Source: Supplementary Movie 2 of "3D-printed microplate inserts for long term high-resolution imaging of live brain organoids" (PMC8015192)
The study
The authors design 3D-printed inserts for 24-well glass-bottom plates that hold human brain organoids at fixed positions, and test whether whole live organoids can be grown and imaged on them over long periods.

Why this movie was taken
It tests whether individual cells can be followed inside an intact organoid. The organoid is a "chimera" made from human embryonic stem cells, H9 and H9-GFP mixed 100:1, grown for about 30 days on insert #3. No drug or tumour cells are described for it. Green is GFP, which marks only cells from the H9-GFP line (the paper says neuronal progenitors and neurons at different stages); unlabelled cells are dark. Single panel: a confocal maximum projection of 35 planes 0.685 µm apart, 20x objective, one frame every 20 min for about 20.3 h, with a printed clock. Small coloured dots and lines are overlaid cell-tracking marks, not fluorescence. Scale bar 100 µm.

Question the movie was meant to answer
How do individual GFP-labelled cells in the organoid behave over time, including whether and how they move or divide?

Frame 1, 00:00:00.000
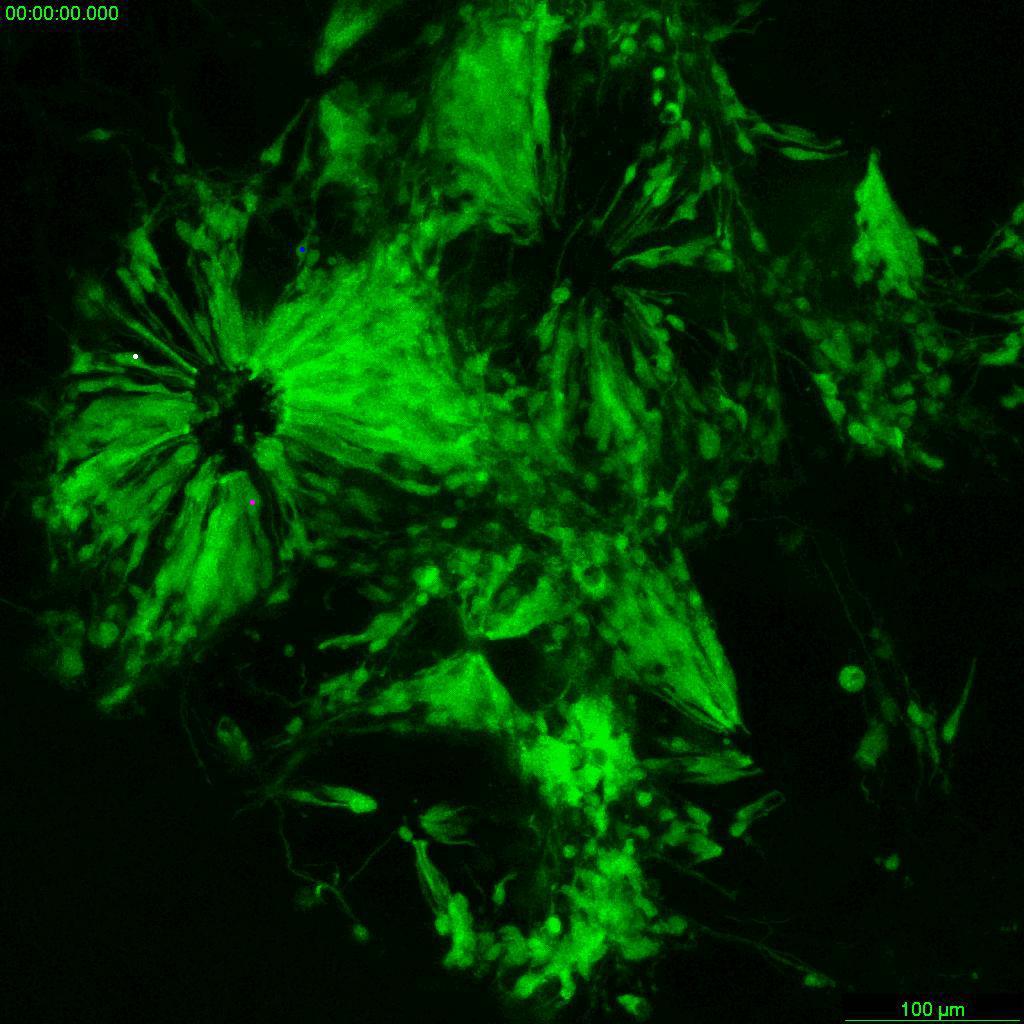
This organoid is building neural rosettes, small counterparts of the embryonic neural tube. Progenitors in a rosette normally form a pseudostratified epithelium: each is a thin column with its apical end at a central lumen and a basal process reaching outward. In such epithelia the nucleus travels basally for DNA replication and returns to the lumen for mitosis, and newborn neurons detach and migrate outward.

Here the largest rosette is already well polarised, with GFP-labelled columns converging on an unlabelled centre, probably the lumen. A neighbouring rosette is more sparsely labelled, and smaller fans taper to points that are probably other apical surfaces. Labelled columns sit in dense wedges beside dark sectors, which must hold unlabelled H9 cells or space. Such wedges suggest that H9-GFP descendants stayed together as clones, though founders clumping at mixing would look similar. Between and beyond the rosettes, rounder cells and cells with long, thin processes are probably migrating or differentiating neurons, but GFP marks lineage, not cell type. Isolated round bodies could be dividing or dying cells.

Tracking marks pick out two cells within the large rosette's wall and one near its outer edge. Following them should test whether cell bodies shuttle along the apical-basal axis, divide or leave; one frame cannot show this.

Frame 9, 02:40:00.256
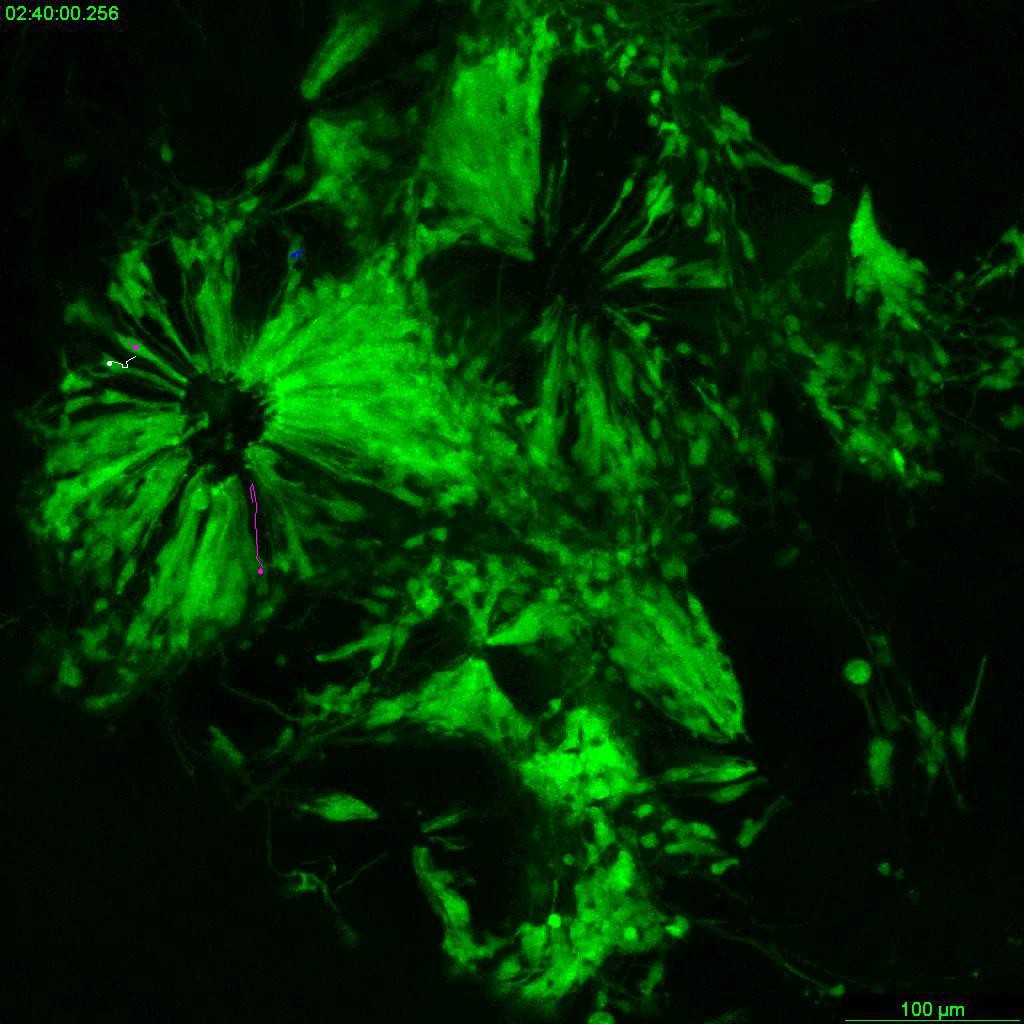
Cell bodies are shuttling within a rosette wall that keeps its overall architecture, as expected of a pseudostratified epithelium. The tracked cell beside the large rosette's lower wedge moves about 10 µm to the lumen's edge, where its body looks rounded at 0:20–0:40, then reverses and travels about 50 µm basally. Some 40 µm of that outward run falls between 0:40 and 1:40, peaking near 1 µm/min before slowing. This fits an apical visit, perhaps a mitosis, followed by the basal leg of interkinetic nuclear migration, but the track alone cannot exclude a newborn neuron or basal progenitor leaving the apical zone.

The second wall cell moves outward about 15 µm, a small part of which is drift of the whole rosette; the cell at the outer edge shifts little beyond that drift.

Rounded labelled cells next to the lumens of both rosettes are gone by 1:00. Progenitors typically round up apically for mitosis, so these were probably divisions, although no daughter pairs are resolved and movement out of the imaged planes is possible.

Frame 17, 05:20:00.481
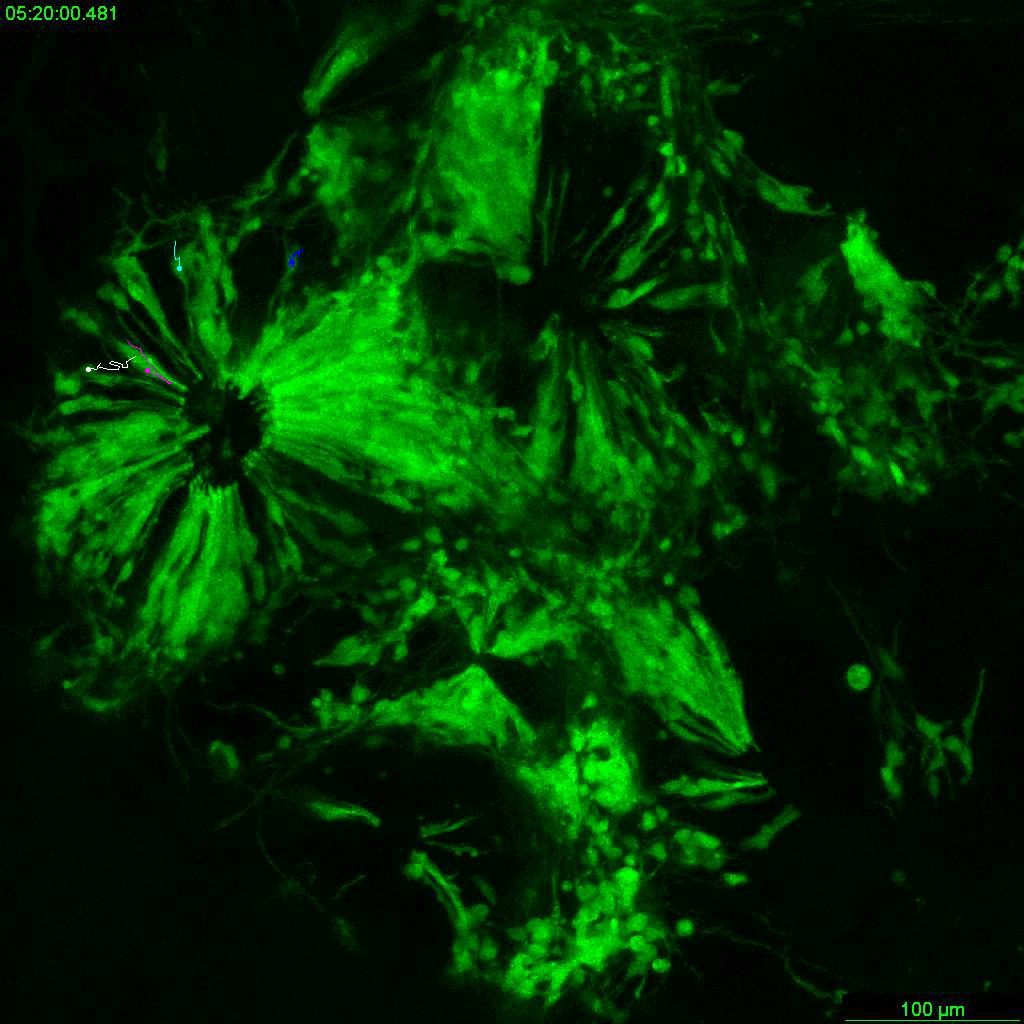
Cell bodies now move in both directions through the large rosette's wall, and one rounds during its apical visit, strengthening the case for interkinetic nuclear migration. A cell tracked since 1:40 edges inward, then covers about 16 µm to the lumen between 4:20 and 4:40, where it is bright and rounded; by 5:20 its marker sits about 16 µm back. The tracking marks now branch into two paths from that apical point, so whoever tracked the cell evidently scored a division. An elongated labelled neighbour overlaps it, so the image itself does not separate two daughters. The earlier wall cell creeps another 12 µm or so outward, with back-and-forth steps. An outer cell marked from 3:40 moves about 15 µm inward, only partly through tissue drift, while the outer cell followed since the start barely exceeds that drift. Unsynchronised progenitors would behave this way.

Rounding recurs apically elsewhere. At the tapered end of the long fan, a labelled bulb swells around 4:00–4:20 and is gone by 5:00, a duration that fits mitosis. Another round cell now sits beside the neighbouring rosette's lumen. By contrast, the isolated sphere outside the rosettes stays round throughout, too long for ordinary mitosis, so it is more likely detached, arrested or dying.

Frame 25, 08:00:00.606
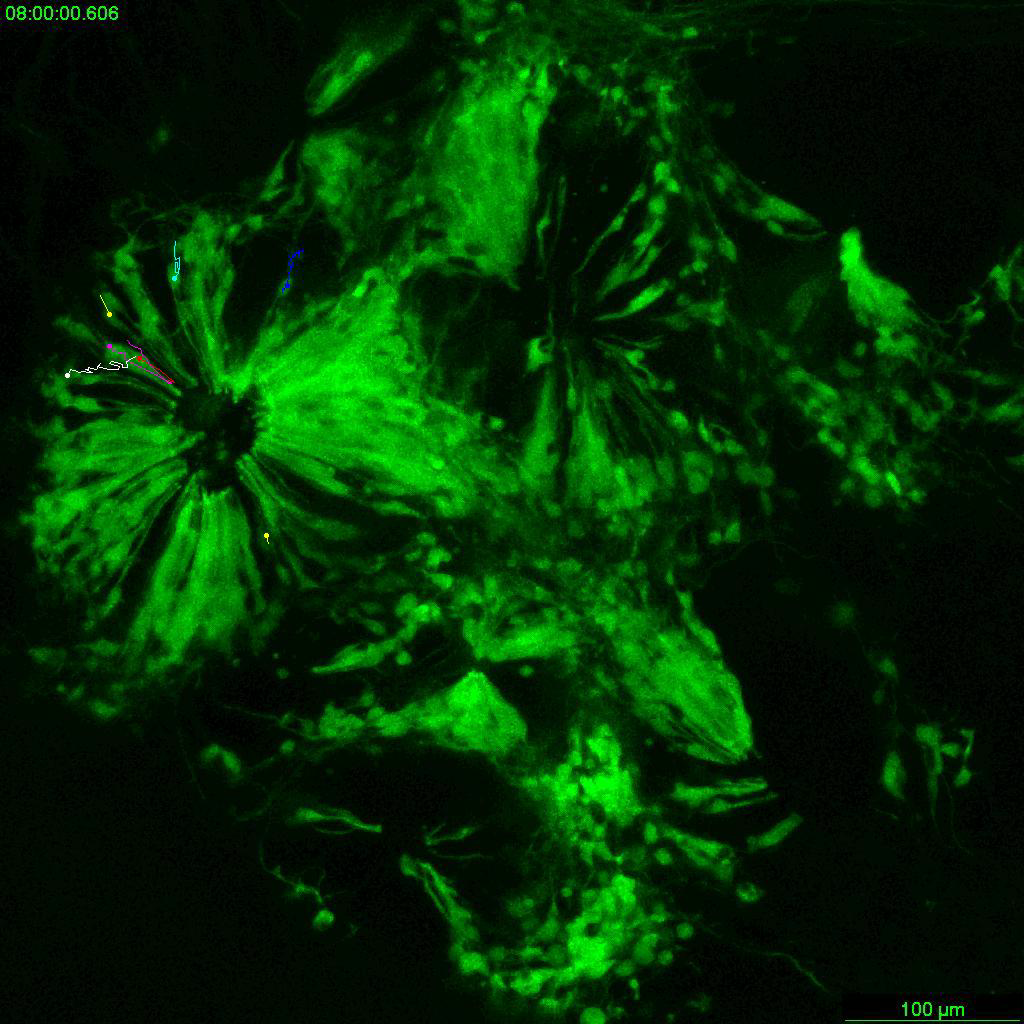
Nuclear shuttling continues in the large rosette, and one cell has now completed a full apical visit. The cell that had turned back near the lumen moves about 25 µm basally, roughly 10 µm of it in the first 20 minutes before it slows to little more than tissue drift. A second labelled cell then rounds at the same apical site at 7:00–7:20, briefly looking two-lobed, and by 8:00 its marker has run about 20 µm outward, fastest after 7:40. The lobes could be daughters or two overlapping cells. An elongated labelled cell already lay behind the first when that one rounded, so this is more likely a neighbouring progenitor taking its own turn at mitosis than a late sister. Human neuroepithelial cells in brain slices need about 36 h per cycle (PMC5290330), so one lineage would not normally divide twice here.

Inward movement is also episodic: the outer cell followed since the start, nearly still before, jumps about 15 µm toward the lumen between 5:40 and 6:20, then pauses. Two newly marked cells also start inward. Fast bursts suggest active transport along the column, probably by motors and actomyosin, alongside passive crowding.

The isolated sphere drifts over 30 µm, then fades after 7:00, supporting a detached cell leaving the imaged planes, or one dying.

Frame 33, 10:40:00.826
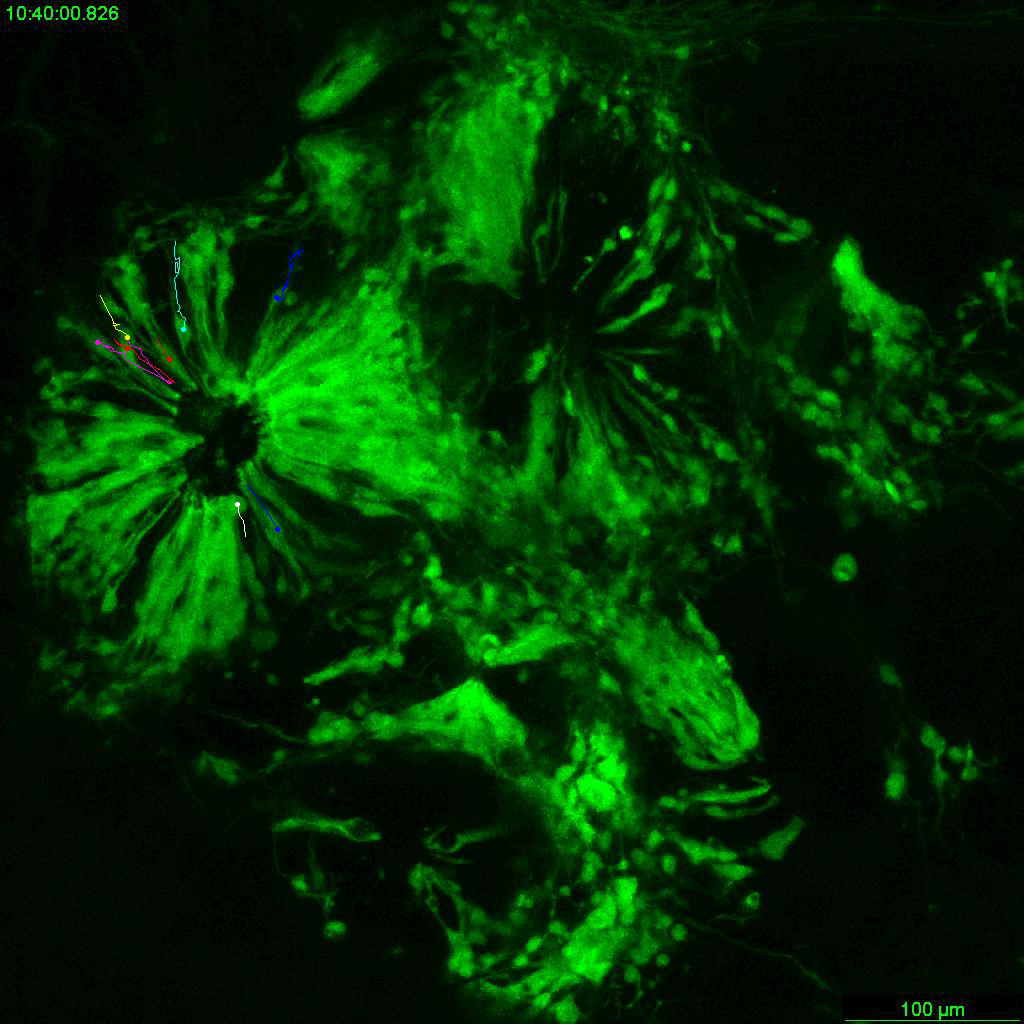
A labelled progenitor completes an apical round trip here, the clearest interkinetic cycle so far. The cell beside the large rosette's lower wedge moves about 33 µm to the lumen between 8:00 and 9:00, rounding there at 8:40–9:00, then travels back almost to its starting depth by 9:40, two-thirds of that in the first 20 minutes. No rounded cell stays behind at the site. Instead a brighter, elongated neighbour, already alongside during the approach, rounds there at 10:00 and has moved about 30 µm basally by 10:40. As at the earlier paired departure, adjacent progenitors seem to take turns at the lumen, which argues against staggered sisters; cytokinesis remains unresolved.

Return is faster than approach in this cell. Others approach in steps: the outer cell marked since 3:40 gains nearly 30 µm but pauses from about 9:00 to 9:40, while the outer cell followed since the start gains only about 7 µm.

In the neighbouring rosette, a bright rounded body with a beaded process appears around 10:00–10:20, well away from the lumen, perhaps a fragmenting, dying cell. A sphere sharpens again outside the rosettes from 9:00; if it is the earlier one, its fading was probably loss of focus.

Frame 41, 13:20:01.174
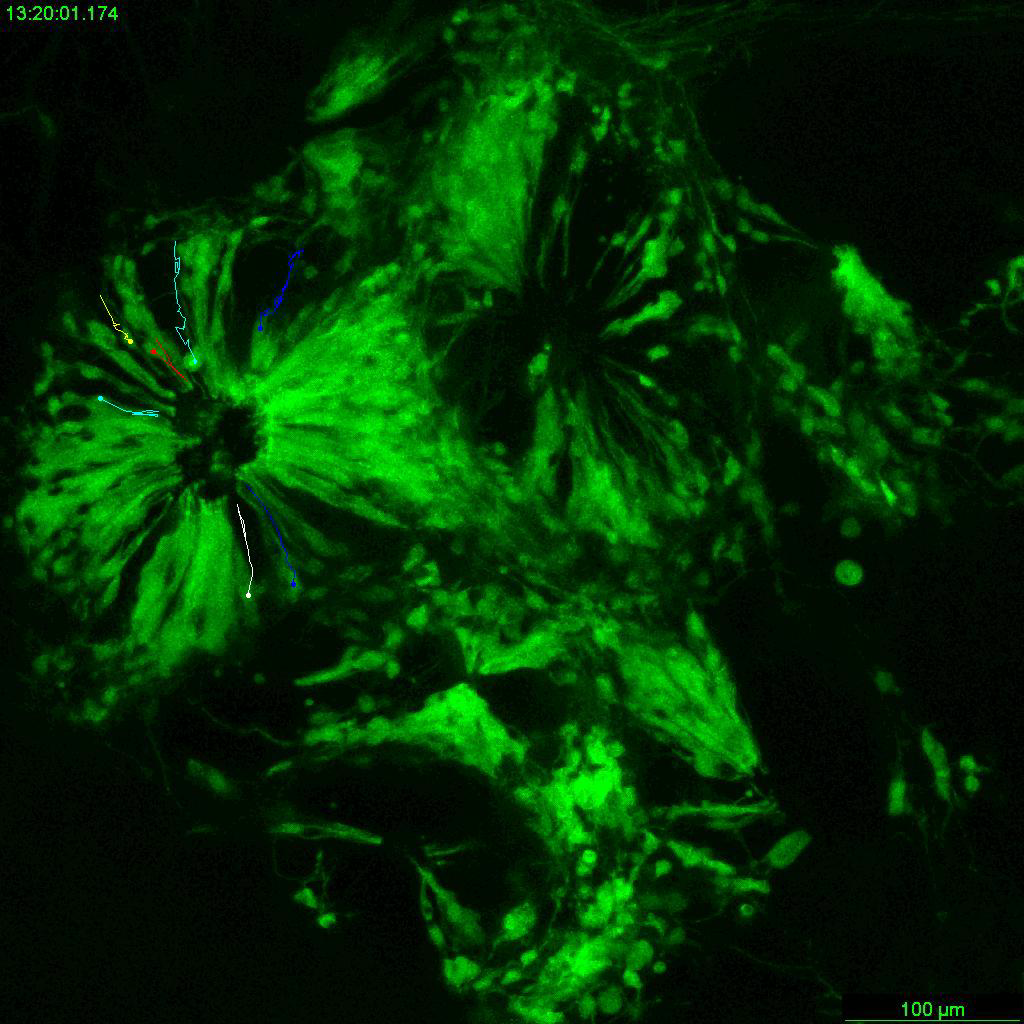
The large rosette shows both ends of the cycle in adjacent columns. A progenitor marked from 10:00 reaches the lumen and rounds there at 12:40, then moves about 27 µm basally by 13:20. Beside it, the outer cell marked since 3:40 stalls until 11:40, advances about 19 µm, and at 13:00–13:20 is a bright, rounded body close to the lumen. Both look mitotic, though no daughters are resolved; the second cell's stepwise approach took over nine hours. The outer cell followed since the start also creeps inward, about 18 µm.

A cell leaving the lumen beside the lower wedge travels about 50 µm basally, some 30 µm in the first hour before slowing. Its neighbour adds about 30 µm in steps. On the opposite flank, a newly tracked cell hovers near the lumen, then moves about 30 µm outward after 12:40. In embryonic brain, basal movement is similarly quick for about 30 minutes and then slower, helped by recoil of crowded tissue under the apical surface (PMC5931692). The same could act here, but active transport is not excluded.

The neighbouring rosette's beaded body disappears, compatible with death or with leaving the imaged planes. The isolated sphere remains round, again arguing against ordinary mitosis.

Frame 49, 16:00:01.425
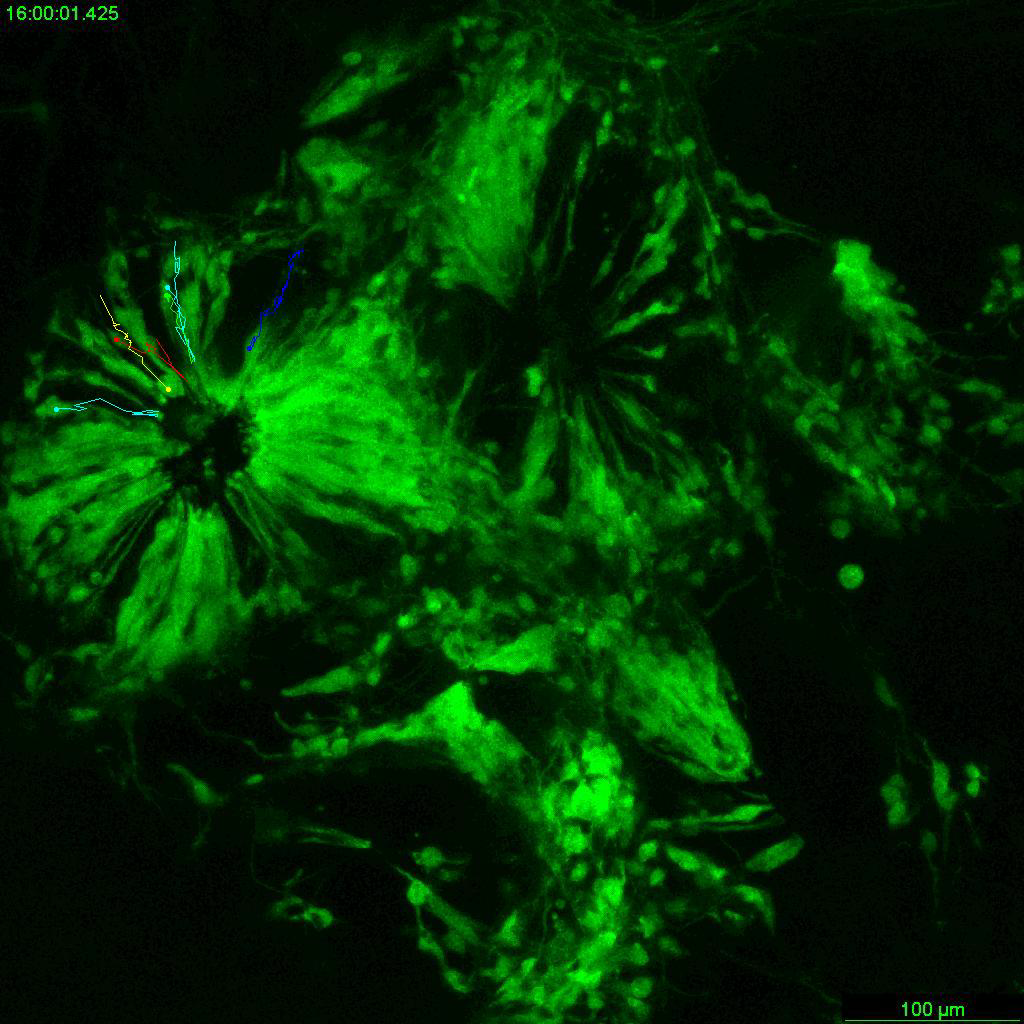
A probable division plays out with two followed products. The outer cell marked since 3:40, rounded near the lumen until 13:20, continues as two tracks: from 13:40 two markers leave one point and travel basally together, about 30 µm in the first hour and then more slowly, ending about 40–45 µm away. The tracker therefore scored sisters returning side by side, although the two bodies stay within about 10 µm of each other and are not cleanly separated in the image. The parent's halting approach took over nine hours, so this is a strikingly asymmetric round trip.

The asymmetry is not a rule. A neighbouring progenitor stalls until about 15:00, edges inward, then covers roughly 20 µm in the final 20 minutes and is rounded at the lumen at 16:00. Such a burst, about 1 µm/min, suggests active apical transport; in zebrafish retina, brief directed apical runs likewise precede mitosis (PMC2791877). Another cell in adjacent columns steps about 17 µm outward between 15:00 and 15:40, so opposite traffic passes within one small sector.

Dark ovals briefly part labelled columns near the large rosette's lumen at 13:40, and one now sits in the long fan's tapered end; these may be unlabelled H9 cells rounding for mitosis. The isolated sphere remains unchanged.

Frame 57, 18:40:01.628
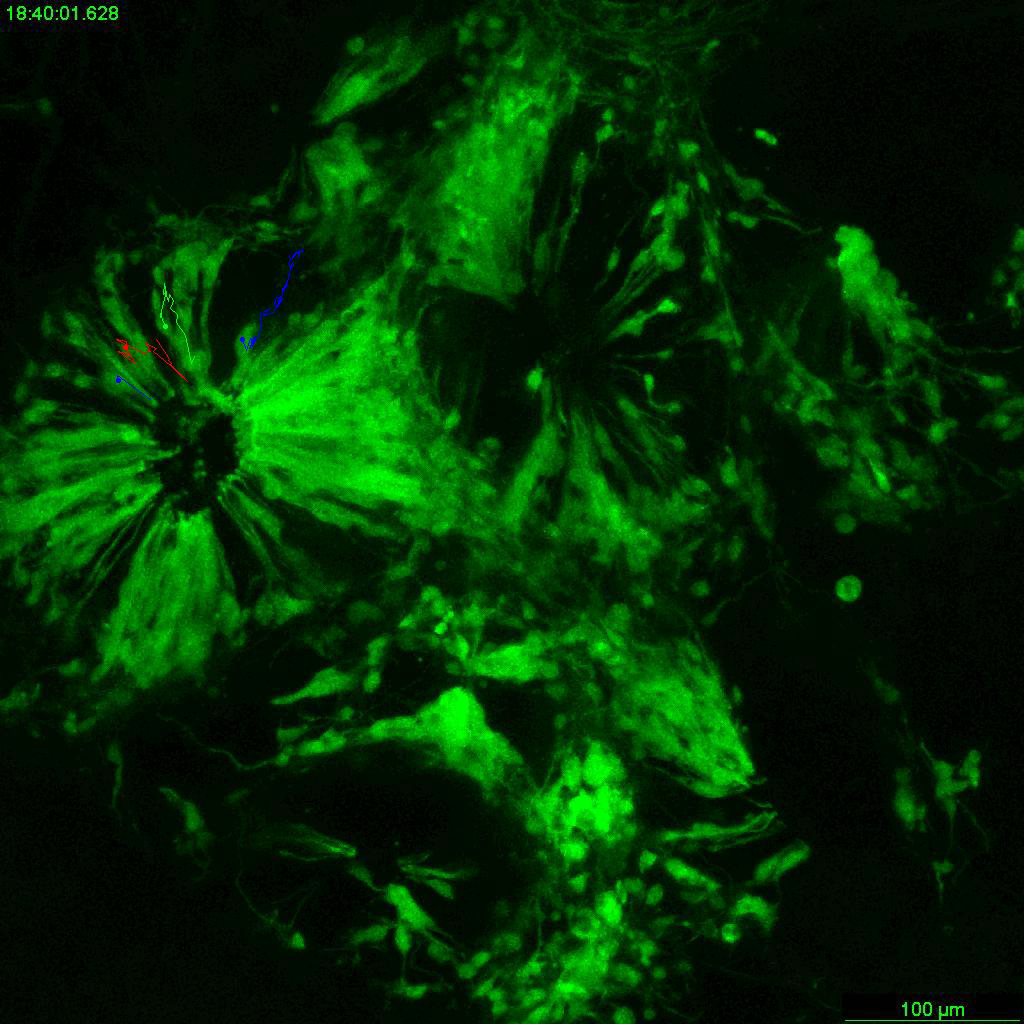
Progenitors in the tracked sector of the large rosette now take successive turns at the lumen. The cell that reached it at 16:00 stays rounded at 16:20, then moves about 24 µm basally by 17:20. A newly tracked progenitor is rounded at the lumen at 17:40 and moves about 23 µm basally by 18:20. Two more rounded labelled cells sit beside the lumen at 18:00 and fade by 18:40. Two neighbours go almost nowhere: one stays mid-wall, jittering, and the inward-moving cell followed since the start halts short of the lumen. Fast legs separated by long pauses suggest that apical-basal movement is gated cell by cell, probably by cell-cycle stage, rather than driven by whole-wall flow. Of the two sisters scored at 13:40, one track ends after 16:20; the other doubles back more than 20 µm toward the lumen, so basal travel need not be one-way.

In a small fan below the large rosette, a labelled body condenses at the convergence point at 16:40–17:00 and gives way to thin strands by 17:20, compatible with mitosis. Dark ovals come and go in the long fan, present at 16:40–17:00, absent from 17:20 and back at 18:40, as transiently rounded unlabelled cells would be. The isolated sphere stays round.

